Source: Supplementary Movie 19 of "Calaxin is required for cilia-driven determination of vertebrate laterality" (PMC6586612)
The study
Calaxin, encoded by efcab1, is a calcium-binding protein associated with the dynein motors of cilia and flagella. The authors knock out the gene in mice and zebrafish and examine cilia, their movement and the left-right body axis. In zebrafish, cilia in Kupffer's vesicle drive a fluid flow that helps set this axis.

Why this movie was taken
It belongs to a set of zebrafish movies comparing wild type, efcab1 -/- mutants (CRISPR/Cas9, 11 bp insertion with a stop codon) and mutants injected with efcab1 mRNA. This one is the mRNA-injected mutant. Embryos were selected at 12 hpf, embedded in agarose and filmed live in bright field with a high-speed camera at 1000 frames per second. There is no fluorescent marker; the image is grey-scale, one panel between black margins. No clock is printed. The white bar is a scale bar whose length is not given in the available text; playback speed is not stated.

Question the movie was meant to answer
How do Kupffer's vesicle cilia move in a mutant embryo given efcab1 mRNA?

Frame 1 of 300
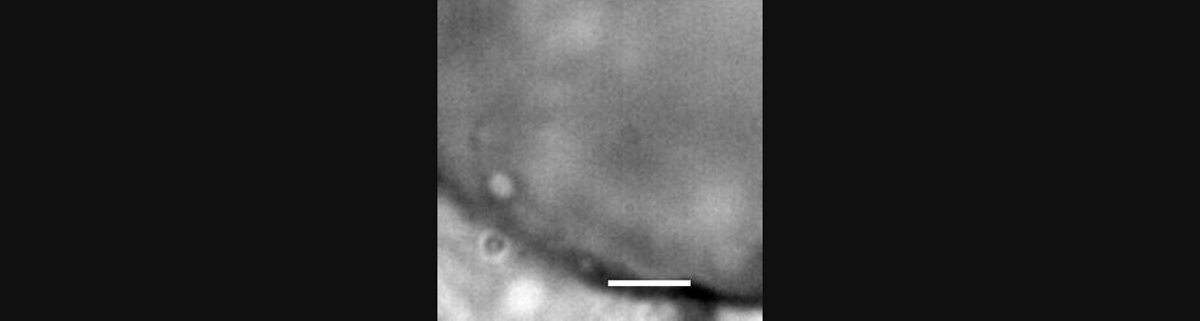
Kupffer's vesicle is a fluid-filled sac at the tail end of the embryo, lined by epithelial cells that in zebrafish mostly carry a single motile cilium each. Outer and inner arm dyneins slide the doublet microtubules of each axoneme, and because the cilia rotate and are tilted, their strokes add up to a directional flow that biases left-right gene expression around the vesicle. Calaxin binds calcium and associates with the dyneins, so losing it could weaken their force, disturb their coordination or leave some cilia still. This mutant embryo received efcab1 mRNA, so the test is whether restored calaxin brings back regular beating. Wild-type and uninjected mutant movies are needed for that judgement.

At this moment, the tissue shows a curved dark boundary, probably the vesicle's epithelial edge, between a paler region and a smoother grey one; which side is lumen is not certain from one unlabelled frame. Small round bodies near the edge are probably cytoplasmic granules or droplets, though one could be a cilium seen partly end-on. No ciliary shaft is clearly resolved, as expected for something about a quarter of a micrometre thick in bright field. Beating therefore cannot yet be judged; at 1000 frames per second, the 300 frames would cover about 0.3 s if none were dropped, enough for several cycles at the tens of hertz reported for these cilia.

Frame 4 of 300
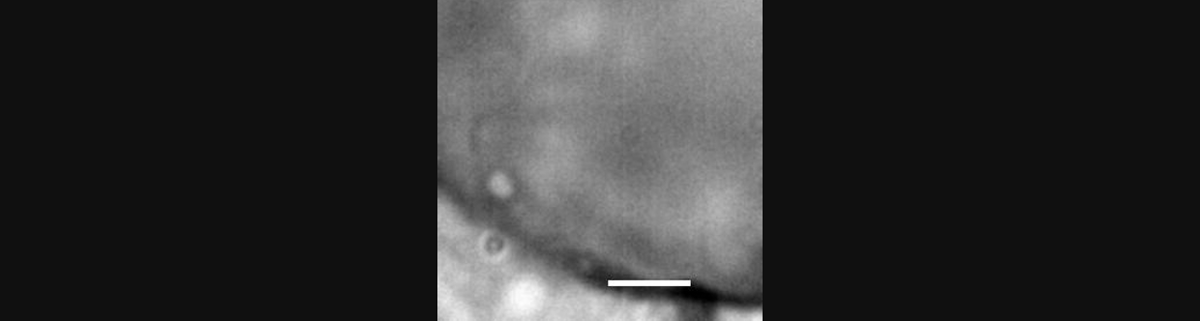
Two cilia seem to be moving already in this rescued embryo, although three frame intervals, about 3 ms at the stated rate, are far too short to call it beating. Within the pale patch in the grey region a thin dark upright shaft gains contrast, and its lower part, nearest the epithelium, shifts by roughly a tenth of the scale bar toward the bright round body. Beyond that round body a thin pale line appears where nothing showed at the start, as a cilium swinging into view would. Both are only a few times stronger than the image noise.

A Kupffer's vesicle cilium turning at the 34 to 42 Hz reported for wild-type embryos (PMC5383854) would complete only about a tenth of a turn in this time. The presumed epithelial edge and the round bodies hold their positions, but vesicle flow of about ten micrometres per second would carry a free particle only hundredths of a micrometre, so this does not show that the bodies are fixed in cells. A repeat along the same path is needed before dynein-driven beating can be claimed.

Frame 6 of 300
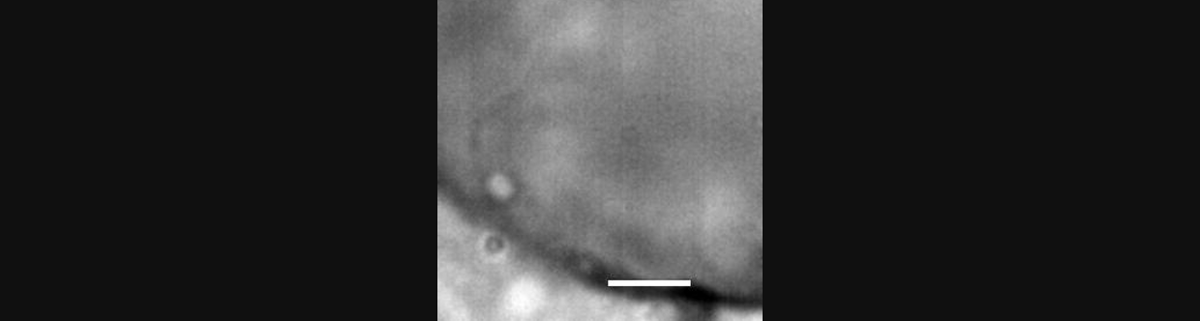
Both probable cilia keep moving over these 2 ms, so at least some dynein-driven motility looks likely in this injected mutant, though not yet a repeating beat. The dark upright shaft in the pale patch becomes clearly stronger than the noise along most of its length and advances toward the bright round body by about a tenth of the scale bar. At about 40 Hz a rotating cilium would turn nearly 30 degrees in this time, so a step of this size is what a beating shaft seen side-on should show.

The pale line beyond the round body is now a bowed thread whose lower end has moved further than its upper end, as bending of an anchored shaft would produce. The small curved outline just above the round body stays in place and is probably a stationary body or cell border rather than the cilium itself. The epithelial edge and both round bodies hold still, so the two shafts are not being carried by movement of the embryo.

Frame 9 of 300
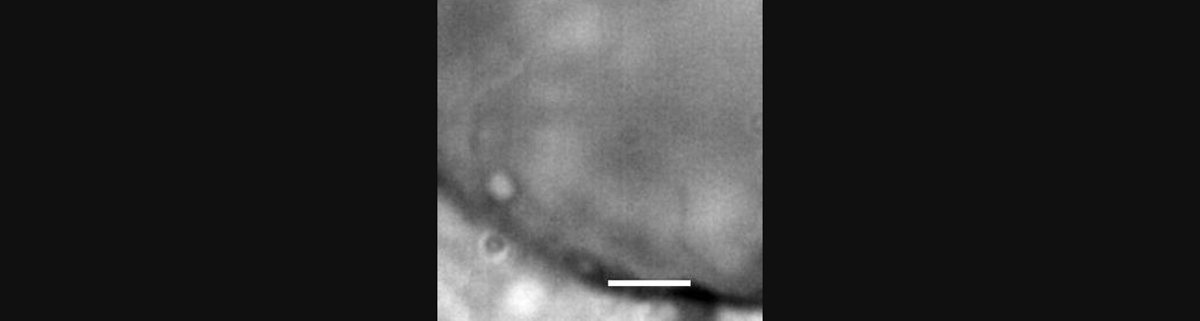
At least two cilia are now moving in this rescued embryo. A thin dark upright line, probably a ciliary shaft seen side-on, borders the pale patch in the grey region and shifts steadily toward the bright round body, covering roughly a fifth of the scale bar in 3 ms. The round bodies and epithelial edge stay put, so the embryo as a whole is not drifting. Brownian motion or vesicle flow would be too slow to move it so far, so dynein-driven bending is the likeliest cause.

Beyond the bright round body, the pale oblique line moves as well: its middle swings away from the first cilium by about a quarter of the scale bar in the same 3 ms while its upper end lags. That speed and bending make a second motile cilium much likelier than a cell border.

Both lines lie in the grey region, which makes that side the likelier lumen. One partial, one-way sweep of each shows motility but gives no frequency or rotation, and cannot credit the mRNA without the uninjected mutant. The lines should return along repeating paths if this is regular beating.

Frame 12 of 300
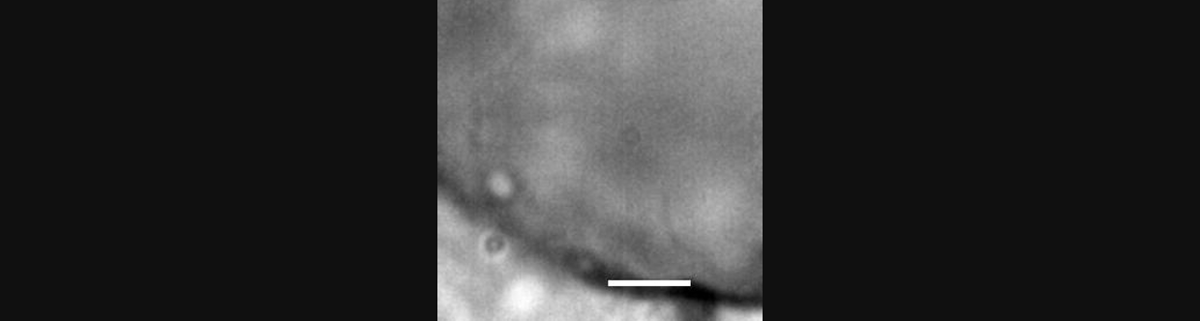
The first cilium is still in its sweep, which strengthens the case for active beating in this injected mutant. Its dark shaft keeps moving toward the bright round body at a similar pace, by about another fifth of the scale bar in 3 ms, and it is now bowed, its far part ahead of the part nearer the epithelium. That is what dynein-driven bending of a shaft anchored at its base would produce, whereas a drifting thread would move as a whole. Its far part keeps its contrast while the part near the base weakens, probably because that part bends out of focus. It has not reversed.

The second cilium beyond the round body also continues. Its pale oblique far part keeps swinging away from the first cilium, and a short dark segment now continues it toward its base. In bright field a thin shaft can change from pale to dark where it crosses the focal plane, so this is probably one tilted cilium and not two. The epithelial edge and round bodies stay put. Frequency, regularity and the contribution of the mRNA remain open.

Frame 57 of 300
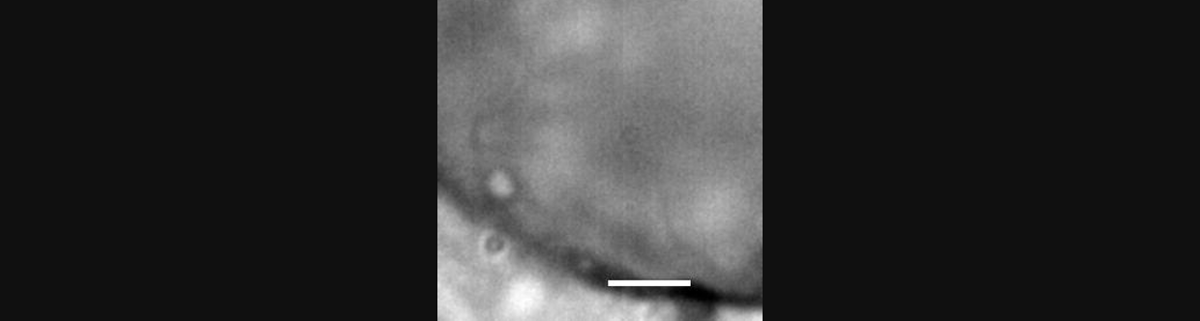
The cilium beside the pale patch has completed its first stroke, made one whole further cycle, and is sweeping a third time, so this rescued embryo has repeating, dynein-driven beating. Its dark shaft passes the same place on the patch's inner border at about 22 ms intervals, which is close to 45 Hz. Each sweep toward the bright round body covers about two thirds of the scale bar. On the way back the far part is nearly lost, but the part nearest the epithelium can be followed returning, so the shaft is anchored there and probably tilts out of focus, as rotation would cause.

The second cilium, beyond the round body, cycles too and more slowly, roughly every 27 ms. It crosses as a pale line when moving away from the first cilium and as a dark line when moving back. A shaft lying on opposite sides of the focal plane in its two half-strokes would do this, which fits rotation better than a flat, planar beat. The small curved outline near its base does not move. The epithelial edge and round bodies are unchanged.

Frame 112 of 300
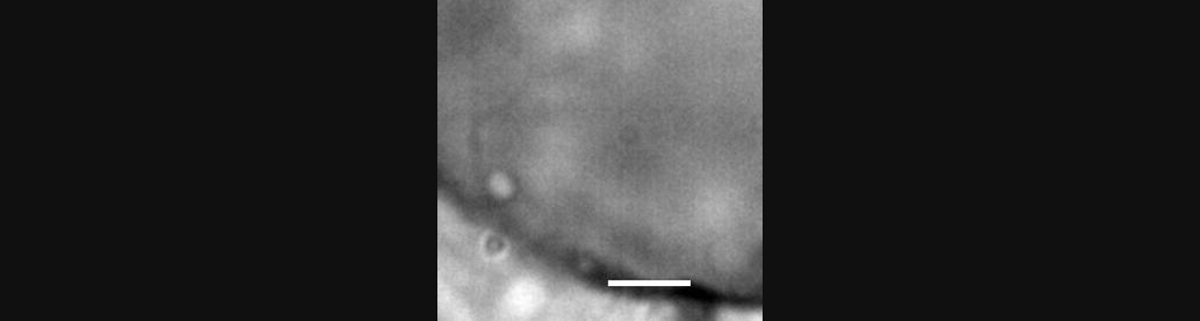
The cilium beside the pale patch is still beating in this injected mutant, so its dynein-driven motion is sustained. After the stroke seen at the previous frame it makes two more sweeps along the same path, again 22 to 23 ms apart, so the rhythm is steady at close to 45 Hz. The last of these ended some 6 ms ago; its far part then faded, and its near part is now back close to the epithelium, at the start of another stroke. The near-complete loss of the far part on each return still fits tilting out of focus during rotation.

The second cilium, above the bright round body, also keeps its own cycle of about 27 ms. Its dark return stroke faded a few milliseconds ago, and the pale line that marks the opposite stroke is just beginning to reappear. The epithelial edge and round bodies are unchanged, so tissue movement is an unlikely cause. How much the mRNA contributes remains open.

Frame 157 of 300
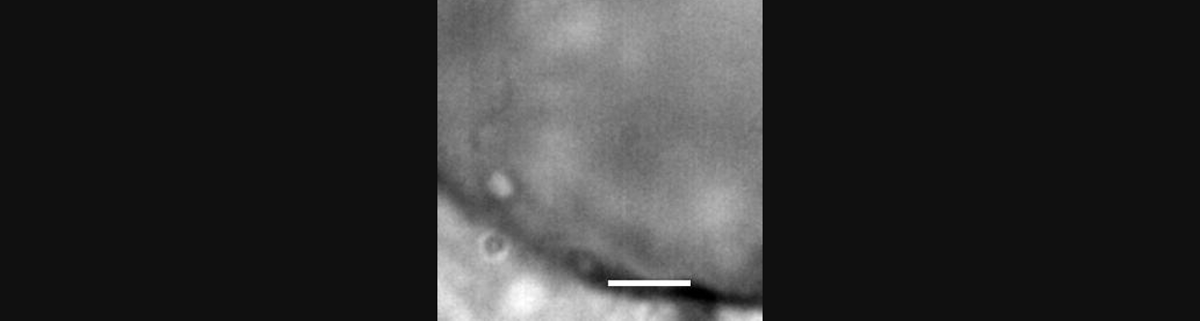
The cilium beside the pale patch keeps beating in this injected mutant, so its dyneins are still driving sustained motility. It makes two further complete sweeps toward the bright round body in this interval, 22 ms apart and along the same path, so the rate holds near 45 Hz. Its far part was lost at the end of the last sweep, about 7 ms ago, and only the near part is visible now, back beside the epithelium and turning for the next stroke.

The second cilium, above the bright round body, is in the half of its cycle when it crosses as a dark, bowed line toward the first cilium. In the preceding milliseconds its far part was still pale while its near part was already dark, and the pale part then shrank toward the tip, as expected if a tilted shaft is passing through the focal plane. The two cilia no longer stand in the relation they had in the first strokes, so neighbouring cilia here are not locked to one rhythm. The epithelial edge and round bodies have not changed.

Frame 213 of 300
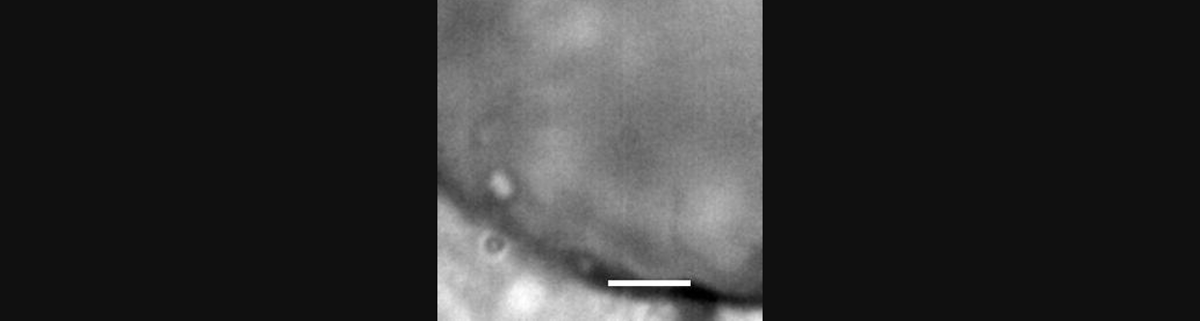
The cilium beside the pale patch still sweeps the same way about 0.2 s after its first stroke, so dyneins in this injected mutant sustain a repeating beat. In the last 4 ms its shaft moves from the patch's inner border toward the bright round body by about a quarter of the scale bar, close to its original pace. This is the third pass since the previous frame, and all are 22 to 23 ms apart, so the rhythm near 45 Hz has neither slowed nor become irregular.

Above the round body, the second cilium finishes its dark stroke toward the first cilium: it shows a long, wavy line whose tip is still pale at first, which then shortens to a hook near its base and fades. Its base holds its position throughout, as for an anchored shaft bending and tilting through focus. The epithelial edge is unchanged. Two regularly beating cilia would fit restored motility, but only comparison with the uninjected mutant can show what the mRNA contributed.

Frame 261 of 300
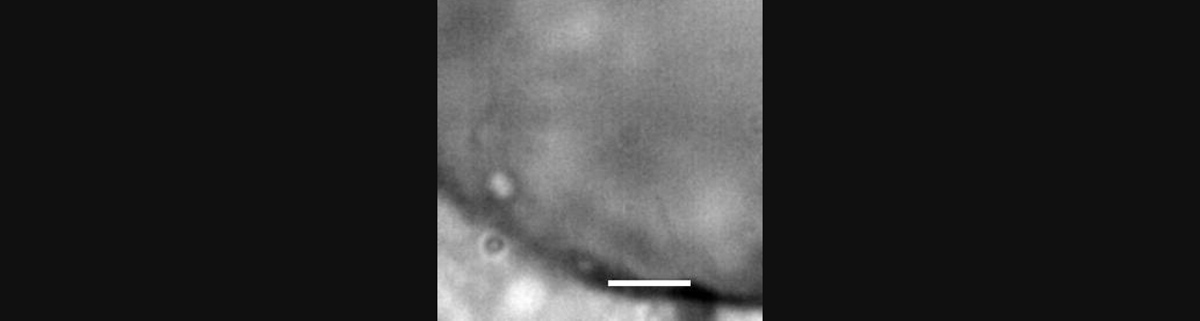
The cilium beside the pale patch is still beating about 0.25 s after its first stroke, and this interval holds two more sweeps, again 22 to 23 ms apart. Over about 11 ms of the latest one its shaft crosses from within the patch toward the bright round body, covering somewhat more than half the scale bar without reversing. It bows midway and ends leaning toward the round body, its far part ahead, as dynein-driven bends on a shaft anchored in an epithelial cell would produce. The stroke toward the round body takes slightly longer than the return, so the projected cycle is not symmetrical.

Beyond the round body, the second cilium is seen as a pale oblique line that shortens toward its tip while a dark segment lengthens below it. The two segments meet end to end and share one rhythm, so they are a single tilted shaft crossing the focal plane. The steady epithelial edge argues against tissue movement. The beat persists, but the mRNA's contribution still needs the uninjected mutant.

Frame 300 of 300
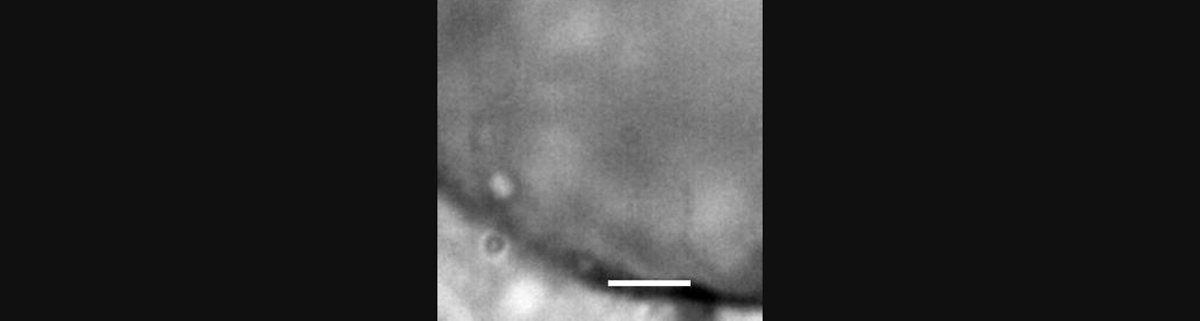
The cilium beside the pale patch is still being driven by its dyneins at the end of the record, about 0.3 s after the start, with no sign of stopping. It makes one whole sweep early in this interval, returns, and over the last 5 ms or so its upright shaft moves through the patch to the inner border, well into its fourteenth visible sweep toward the bright round body. Thirteen crossings of one point, 22 to 23 ms apart, give close to 45 Hz with little variation.

The second cilium completes another dark stroke toward the first cilium, fades, and reappears as a pale line in the last two milliseconds, starting the opposite stroke. It keeps a slower rhythm of about 37 Hz to the end. The small loop near its base is a stationary outline, not part of the beat.

Two cilia in this injected mutant therefore beat repeatedly and regularly, as restored calaxin would allow. The second probably rotates. Net flow and the fraction of motile cilia are not shown, and rescue still depends on comparison with the uninjected mutant and wild type.

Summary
Kupffer's vesicle epithelial cells usually carry one motile cilium each, whose axonemal dyneins slide microtubule doublets to bend the shaft; the combined strokes drive the flow that biases left-right development. In this efcab1 mRNA-injected mutant, two cilia beat throughout the 0.3 s record. The first, anchored beside the epithelial edge and reaching into the grey region, the probable lumen, sweeps toward the bright round body about every 22.4 ms (close to 45 Hz). It is seen in fourteen successive sweeps, the first already under way in the opening frames and the last unfinished. Each covers about two thirds of the scale bar, with the far part of the shaft ahead of the near part; on the return only the near part stays visible. The second, above the round body, cycles more slowly, about every 27 ms (near 37 Hz), as a pale line one way and a dark line the other. The epithelial edge and round bodies do not drift.

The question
The movie shows that both cilia that can be followed in the mRNA-injected mutant beat regularly, at about 45 and 37 Hz. These rates are in the range reported for wild-type vesicles, averaging about 34 or 42 Hz in different studies (PMC5383854). Repeats of the first cilium's sweep can be seen up to frames 12, 57, 213 and 261, and another is under way at frame 300. For comparison, Movie 17 of the same set, probably wild type, has four cilia repeating at about 41 to 47 Hz, while Movie 18, probably the uninjected mutant, has two cilia that move irregularly, without a single rhythm; neither movie is labelled, so the genotypes are inferred from their order. Slower rotation or irregular motion is the published effect of losing calaxin in these cilia (PMC10139691). The regular beat here therefore looks like rescue, but two cilia in one embryo cannot give the fraction rescued, and net flow is not shown.

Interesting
First, the second cilium reverses contrast between its half-strokes, and its far part can be pale while its near part is dark. This is best explained by a shaft that rotates through the focal plane, because a planar beat within that plane would look the same both ways. I am fairly confident for this cilium and less so for the first, whose return is mostly lost. Imaging at several focal depths would test it.

Second, the two neighbours keep different rates, so they drift in and out of step. The probable wild-type movie also shows a spread of rates between cilia, so uneven mRNA or calaxin is not needed to explain this, though it is not excluded. Tagged calaxin with per-cilium frequency measurements would help.

Third, the tissue edge flickers at about 90 Hz with a weaker component near 121 Hz; together these would wax and wane at about 31 Hz, the recurrence seen in the kymograph. The bright and ringed round bodies flicker at both rates too, and the tissue edge in Movie 17 also flickers at 90 Hz, so vibration of the apparatus is likelier than beating passed on to the tissue. Immobilised cilia and a blank sample filmed on the same set-up would confirm this.

